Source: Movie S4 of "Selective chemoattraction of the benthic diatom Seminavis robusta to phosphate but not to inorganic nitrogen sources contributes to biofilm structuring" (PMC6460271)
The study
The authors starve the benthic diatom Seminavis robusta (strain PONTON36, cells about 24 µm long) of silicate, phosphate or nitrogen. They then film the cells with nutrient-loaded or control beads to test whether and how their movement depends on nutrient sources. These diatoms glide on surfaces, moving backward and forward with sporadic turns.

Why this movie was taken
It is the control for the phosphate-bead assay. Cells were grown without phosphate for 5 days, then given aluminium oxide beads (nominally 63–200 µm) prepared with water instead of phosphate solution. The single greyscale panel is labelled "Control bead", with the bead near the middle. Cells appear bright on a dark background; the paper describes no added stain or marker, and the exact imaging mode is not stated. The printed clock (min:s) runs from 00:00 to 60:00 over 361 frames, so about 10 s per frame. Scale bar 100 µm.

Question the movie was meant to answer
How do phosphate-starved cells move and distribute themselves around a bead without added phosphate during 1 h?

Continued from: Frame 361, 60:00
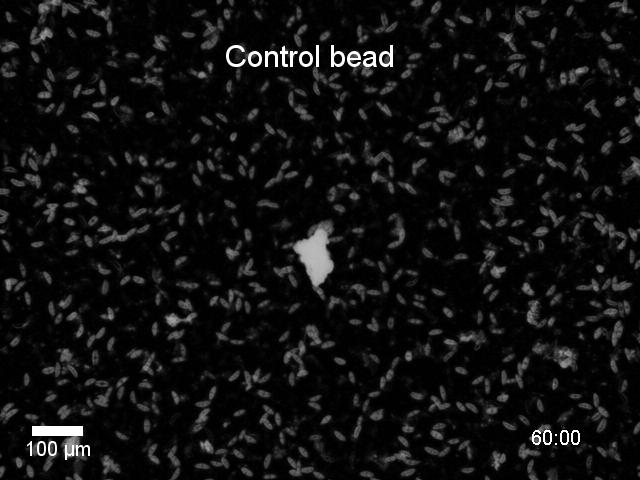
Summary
Phosphate-starved *Seminavis robusta* cells glide over the surface and keep remixing around a bead without added phosphate. In raphid diatoms, gliding is thought to depend on secreted adhesive polymers and an actin–myosin motor along the raphe. The cells start scattered and patchy at 00:00. By 00:40 most change place or neighbours within 10 s, while the bead and debris stay put, so active gliding explains the mixing better than drift.

The share of moving cells then changes strongly. About a fifth of well-separated cells hold still over 10 s in the first minute, half by 15:00–20:00, a peak of about 56% near 23:00, and about a third from 50:00 to 60:00. The lull is equally deep near and far from the bead. Individual cells stop, rest for many minutes and leave: one parked at about 05:40 departs near 34:50, and a V-shaped pair settled by 20:20 has left around 40:30.

No halo forms. Most cells touch the bead and leave, but a few single cells rest at its edge for minutes, notably after 40:00. Files and rafts form and break up, often within a minute, and fixed clumps such as the bright core's arm repeatedly catch and release cells.

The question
Phosphate-starved cells remain dispersed but patchy, without a halo around the control bead, while their motility dips and recovers across the whole field. Between about 10 and 35 µm from the bead, cell cover stays between 0.7 and 1.3 times the distant level all hour. In the companion phosphate-bead movie the same measure climbs from about 0.5 at 10:00 to nearly 4 at 60:00. The narrowest strip at the control bead's surface does gain a few cells after 40:00, but the surface beyond does not, so settling on contact is likelier than attraction. For gathering, the movie answers clearly. For details of movement it answers only partly: which cells move or rest can be counted, but paths, speeds, reversals and turns cannot be followed reliably at this density and interval. One bead of each kind is not a replicated comparison.

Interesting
Over half of the separated cells stop together in mid-hour and many resume, with nothing visible added. The dip and recovery are clear; the cause is unknown. Handling, illumination or an internal rhythm are guesses. In other work, the motile share of silicate-starved cells falls within an hour of adding silicate but not of blank seawater [PMC4742965], so motility can be regulated. Repeating the assay with no bead, and with altered light or a longer settling period, would test the triggers.

Long-resting cells are not simply dead, because some arrive by gliding and leave again. Whether each pauses its motor or is held by mucilage is not shown. Following single cells at higher frame rate, with polysaccharide staining and dwell times on strands, clumps, bead and open surface, could separate these.

Gliding persists for an hour after five days without phosphate, perhaps sustained by internal phosphate stores. Persistence is clear, but activity ends below its opening level and the energy source is not shown. Motile share, cellular phosphate and ATP could be measured over longer starvation, alongside replete cells.

